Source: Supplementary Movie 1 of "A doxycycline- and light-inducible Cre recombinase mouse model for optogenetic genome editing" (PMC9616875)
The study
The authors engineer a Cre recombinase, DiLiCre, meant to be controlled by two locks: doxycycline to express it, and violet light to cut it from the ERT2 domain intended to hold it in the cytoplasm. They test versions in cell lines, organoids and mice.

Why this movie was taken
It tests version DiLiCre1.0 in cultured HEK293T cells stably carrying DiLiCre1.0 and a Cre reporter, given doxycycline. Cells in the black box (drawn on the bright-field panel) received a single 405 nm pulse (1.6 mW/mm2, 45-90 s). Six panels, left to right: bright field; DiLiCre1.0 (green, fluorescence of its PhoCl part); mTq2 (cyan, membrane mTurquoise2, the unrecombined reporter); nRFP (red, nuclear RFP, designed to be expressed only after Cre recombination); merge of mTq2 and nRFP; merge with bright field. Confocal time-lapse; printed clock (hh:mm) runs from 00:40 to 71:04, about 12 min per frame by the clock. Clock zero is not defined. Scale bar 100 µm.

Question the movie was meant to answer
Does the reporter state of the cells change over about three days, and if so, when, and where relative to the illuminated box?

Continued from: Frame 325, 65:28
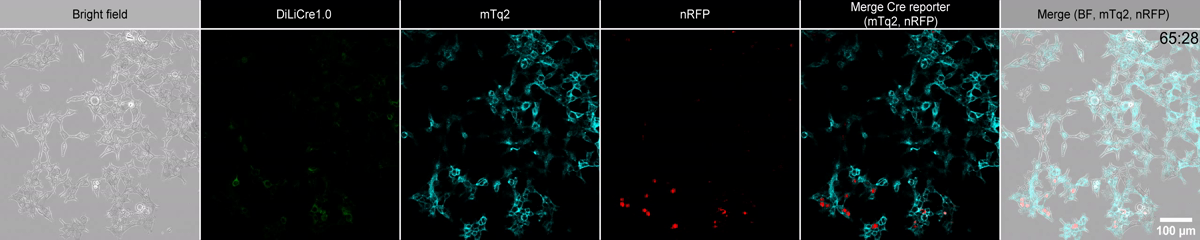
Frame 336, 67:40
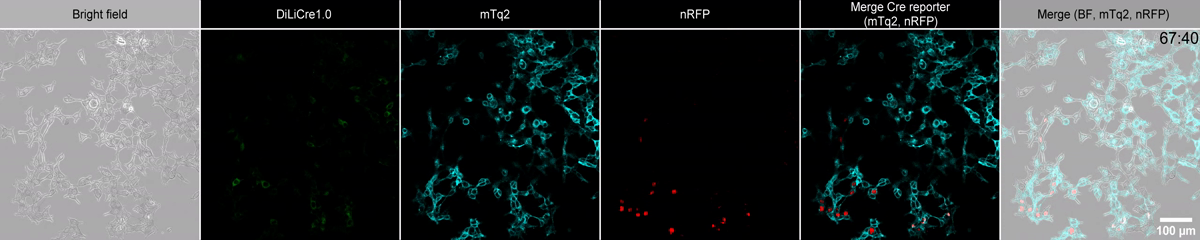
The recombined cells keep their switch, and the outlying pair becomes clear again. Both of its spots, well above the illuminated island, brighten from about 66:40 and are obvious at 67:40, the upper now as bright as the lower. They sit where the pair has been faintly visible for hours, so this is an established lineage returning to focus, not a new switch. That lineage traces back to the positive cell of the group that began outside the box, so it favours rare light-independent recombination or stray light over migration from the lit island. At the large unlit colony's near edge, weak nRFP seen around 66:52–67:16 is again lost by 67:40.

The illuminated island holds about nine nRFP nuclei without clear gain. The neighbouring island's spots thin around 66:16–66:40, then several return, again fitting objects crossing focus.

In the unlit colony, the pair above the gap touches at 65:52 and parts. The lower cell briefly tethers to the cluster overhead at 66:16, loses that link by 66:40, contacts cells beneath, then rounds up as that contact also yields, without nRFP.

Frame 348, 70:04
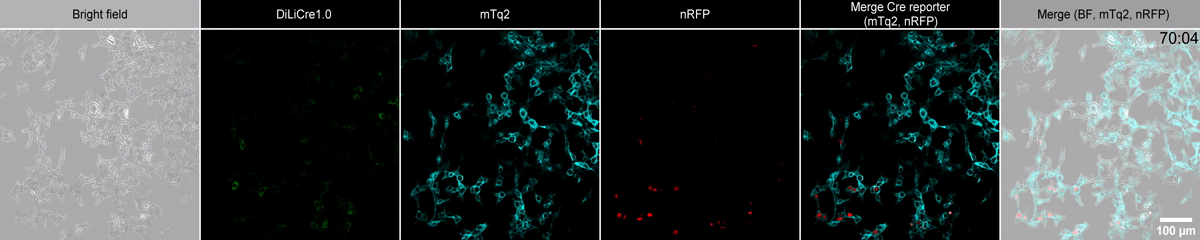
Stable recombination outside the illuminated island is well supported. The lower spot of the outlying pair persists through every frame and is brighter by 70:04, while its upper partner lasts too but is dimmer at the end. Both lie along a thin strand of small cells with little mTq2 of their own, as expected after a switch. Such persistence favours true nuclei over autofluorescence, and descent from a cell outside the box makes leak, or stray light, likelier than migration for this pair.

The illuminated island keeps about nine nRFP nuclei without clear gain, with two drawing together inside its arch. The neighbouring island still holds a few.

Beside the sparse strand, a rounded mTq2 cell becomes a doublet by 68:52, probably dividing without nRFP; only one ring is clear by 70:04. In the large unlit colony, grainy nRFP overlapping mTq2 in a clump from 68:04 fades by 70:04, suggesting a dying cell rather than recombination. Nearby cells become larger and rounder, perhaps entering mitosis.

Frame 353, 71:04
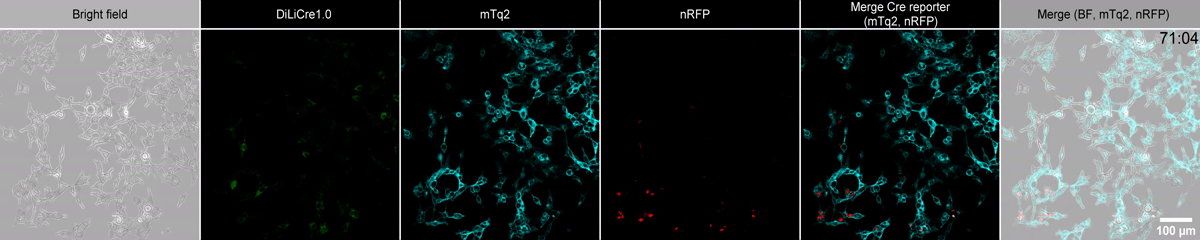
The experiment ends with a stable recombined minority rather than a field-wide switch. The illuminated island keeps about nine nRFP nuclei as its mTq2-positive arch closes into a nearly complete ring by 70:52. The neighbouring island flares into one bright nRFP patch at 70:40–70:52, then shows several separate spots again, far too fast for new recombination and consistent with nuclei or a compact cell crossing focus. The outlying pair persists in its strand, faint at 71:04.

In the large unlit colony, grainy nRFP fills a rounded mTq2 cell around 70:40 and then dims, again suggesting a dying cell. Below the gap, a doublet becomes distinct by 70:28 and stays nRFP-negative, probably a division. A tapered cell also tethers the upper cluster to the gap's pair again.

Over about three days, nRFP appeared first and most densely at the illuminated island, supporting light-triggered recombination, though inefficient, and the positives there multiplied at least partly by division. Outside it, one positive cell migrated to the neighbouring island's flank, while the outlying lineage began in a group outside the box, which points to some recombination without direct illumination.

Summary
DiLiCre1.0 holds Cre behind two locks: doxycycline drives its expression, and violet light should cut PhoCl, freeing Cre from ERT2 to recombine the reporter, a permanent switch from membrane mTurquoise2 to nuclear RFP. At 00:40 the HEK293T cells show mTq2, uneven DiLiCre1.0 and no detectable nRFP. A faint nRFP signal appears in the illuminated island from about 07:00. Three nuclei are clear there by 16:04, five by 22:16 and six by 28:16; the delay presumably includes recombination and RFP production and maturation. One positive cell visibly divides at 43:40–44:16, and the island holds about eight nuclei from then and about nine from 62:28. Many neighbours keep mTq2 without nRFP. An outlying positive cell arises from about 09:40 in a group that began outside the box, becomes a pair of spots near 49:28, probably by division, and persists to the end. Intermittent nRFP appears in the neighbouring island from 36:28 and becomes persistent by 55:40; a positive cell also leaves the illuminated island near 47:00 and reaches that island's flank by about 60:00. Meanwhile mTq2-positive cells multiply, migrate and repeatedly remodel their colonies. DiLiCre1.0 fades in lit and unlit cells alike, so its signal cannot report cleavage.

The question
The movie answers this partly. The reporter state does change: nRFP is absent at 00:40, first discernible near 07:00 and clear by 16:04, concentrated at the illuminated island. The frames at 16:04, 22:16 and 32:04 best show this local switch, and 71:04 shows that a positive minority remains. The large unlit colony, which also expressed DiLiCre1.0, gains no convincing stable nRFP, supporting light dependence. The switch is not cleanly confined to the box. Migration explains one positive beside the neighbouring island. The outlying lineage instead began a few tens of micrometres outside the box, in a DiLiCre1.0-bright group, before that group touched the illuminated island, so leak or stray light is likelier there. The paper's companion movie of doxycycline-treated, unlit cells (Supplementary Movie 3) also shows sparse, mostly weak nRFP, so some light-independent recombination is plausible. The origin of the neighbouring island's first signals stays open, because a group that had touched the illuminated island merged into it by about 26:30. Undefined clock zero prevents measuring the delay from the pulse.

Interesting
First, recombined cells keep proliferating. The illuminated island's nRFP nuclei rise from five to about nine between 22:16 and 71:04, while the area outlined by mTq2 grows about 2.2-fold, so no growth cost of violet light or Cre activity is evident. One division is clear; the rates are rough, because focus and emigration hide nuclei. Track lineages in z-stacks, with illuminated Cre-negative and unlit Cre-active controls.

Second, only some cells of the illuminated island switch, and a group with brighter DiLiCre1.0 outside the box produced a positive without direct light. Fusion level may set both the response and the leak, but incomplete cleavage or reporter silencing could also limit switching. Sparse switching is fairly secure, its cause is not; relate each cell's starting DiLiCre1.0 to its fate across light doses, and genotype negative cells.

Third, DiLiCre1.0 dims across the field by about 22:16, in lit and unlit islands, and it dims similarly in the unlit companion movie, so the violet pulse is not needed. Doxycycline decay, transgene silencing or bleaching could explain this. The dimming is clear, its cause uncertain; replenish doxycycline, vary imaging exposure and blot for the fusion. If protein really falls, the window for photoactivation may be short.

